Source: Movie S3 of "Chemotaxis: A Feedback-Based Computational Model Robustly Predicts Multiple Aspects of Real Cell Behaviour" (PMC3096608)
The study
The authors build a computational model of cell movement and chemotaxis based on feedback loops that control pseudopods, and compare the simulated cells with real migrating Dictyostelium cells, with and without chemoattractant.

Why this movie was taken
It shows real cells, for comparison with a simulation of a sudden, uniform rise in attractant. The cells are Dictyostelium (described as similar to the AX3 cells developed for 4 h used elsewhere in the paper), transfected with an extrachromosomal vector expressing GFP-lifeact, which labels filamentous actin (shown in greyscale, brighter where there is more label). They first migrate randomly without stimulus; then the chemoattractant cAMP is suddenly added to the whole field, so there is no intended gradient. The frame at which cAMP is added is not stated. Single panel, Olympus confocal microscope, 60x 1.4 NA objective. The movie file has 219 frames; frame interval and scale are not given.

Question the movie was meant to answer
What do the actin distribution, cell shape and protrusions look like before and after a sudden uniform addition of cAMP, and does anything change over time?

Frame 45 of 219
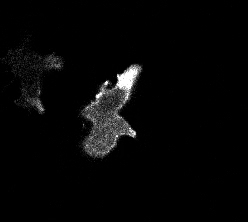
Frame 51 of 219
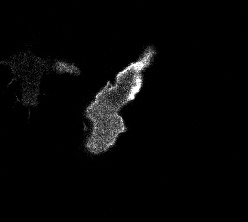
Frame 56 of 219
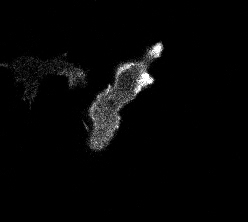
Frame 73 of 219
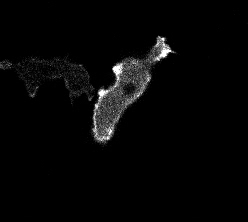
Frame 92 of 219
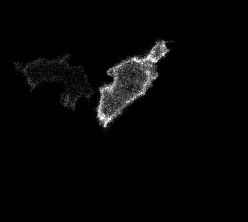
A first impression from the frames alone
Abrupt cortex-wide actin assembly and a stall in both cells, followed by fading. At frame 58 lifeact is focal and the rear cortex is weak. By frame 64 a bright rim runs around almost the whole cell, over a darker interior. My notes put the change at a single step at frame 60 and found that boundary movement fell in both cells. By frame 76 the rim has faded and the interior has recovered. Receptor-driven global actin assembly followed by adaptation is known for cAMP. That frame 60 is when cAMP takes effect is inference, because the addition is not marked.

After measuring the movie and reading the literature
Actin floods the cell edge; movement stalls
Within one or two frames, actin label shifts to the whole edge of a crawling amoeba and both amoebae then in view (2 of 2) nearly stop, which is the well-known "cringe" response to sudden cAMP that this movie was made to show and that the paper pictures in its Figure 4E.

What cannot be tested comes first: the movie has no buffer-only control and no marked addition, so cAMP as the cause rests on the paper's account. What is seen is one event in 2 of 2 cells.

A crawling Dictyostelium cell keeps most of its filamentous actin in its pseudopods. Until frame 58 the bright cell has a bright front and a weak rear cortex. At frame 59 a rim starts to appear, and by frame 60 it covers 95% of the perimeter, rear included. The interior falls by a quarter in that step, the largest such drop in the movie. The rim/interior ratio goes from about 1.2 to 2.0, then returns to 1.16 by frame 76 as the interior refills.

The dim neighbour changes in the same frames, its ratio rising from about 1.0 to 2.2. Most of this is interior loss, and it eases only partly before climbing further. "Faded by frame 76" is true of 1 of 2 cells.

Both cells stall. Edge movement falls to about 40% of its level over frames 30-59, and none of 42 earlier windows in either cell is as slow. Against this, the bright cell was briefly slow in frames 1-10 and the dim cell slower in frames 1-20, so the fall is smaller against that baseline. The stall outlasts the bright rim, ending at about frame 90. A second rise in rim/interior ratio follows at about frames 100-130, with rounding and later a new front.

There are no repeated frames and few saturated pixels. Total fluorescence dipped just before the rim, and a numeric blur test failed, so a small focal change may add to the interior drop; it would not halt two cells. A mechanical response to the addition is not excluded, since brief shear flow does something similar (PMC8415421).

The best explanation is the cringe response to uniform cAMP. The source paper describes actin polymerising all around the perimeter, then rounding, repolarisation and a second peak, citing this movie. Figure 4E prints panels resembling frame 47 as prestimulus and frames 64-66 as stimulated, which supports the inference about frame 60. The simulated Movie S4 makes the same step after its stimulus; S1, a gradient, does not. The two-peak actin response to global cAMP is long known (PMC3795335).

What the paper leaves out is small: the stall measure, the dim cell, and rounding after the trough in one cell. The observation is largely right and the interpretation well supported, but the finding is the paper's own result.

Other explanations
1. Mechanical or shear response to the addition: about 5% as sole cause. For: brief shear flow gives a transient cortical response through the same network (PMC8415421); no buffer control. Against: the paper reports cAMP addition, and the sequence with a second actin rise fits the cAMP cringe. This movie cannot separate the two and both may contribute.
2. Refocus or focal shift: about 1% as sole cause. For: total signal fell over frames 54-57; interior loss exceeds rim gain; slight focal shifts after stimulation are noted by others. Against: focus does not predict the stall in 2 of 2 cells (0 of 42 earlier windows as slow), and the halo is unchanged. A contribution to the size of the interior drop is not excluded.
3. Spontaneous fluctuation: below 1%. For: bright ratio rise at frames 10-13 and a slow spell at frames 1-10. Against: simultaneous in both cells, largest steps in each.
4. Frame pause or splice: no duplicates and no displacement jump at 59-60.

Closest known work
PMC3096608 (source, opened): nearest; same cell and event, named and pictured. Left over: no time course of the real cell, no stall measure, no second cell.
PMC3795335 (opened at passages): global cAMP gives rapid transient peripheral F-actin (about 12 s), depolymerisation (about 15 s) and a second peak (about 20-25 s) with pseudopod extension, citing Futrelle 1982. Same sequence; differs in phalloidin assays of cell extracts and receptor-phosphorylation mutants.
PMC8415421 (opened at passages): uniform chemoattractant or 2 s shear gives a transient global cortical response; same kind, different stimulus.
PMC5800805 (opened at passages): global folate with LifeAct-GFP cortical measurement; similar assay, different ligand and question.
Nothing of substance is left as new. The classical cringe reports cited there were not read.

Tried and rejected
Duplicate or spliced frames; saturation and threshold dependence; focus shift, using halo and total intensity (a pre-event dip found; the later edge-width measure returned no values); spontaneous fluctuation, by ranking steps and sliding windows. The first dim-cell ratio was discarded because its mask met the frame border; a border-padded mask replaced it. Segmentation spikes at frames 105-118 and after 183 (cells near contact, masks splitting) were not read as biology. Numerical figure-to-frame matching was not possible because the figure file is not on disk.

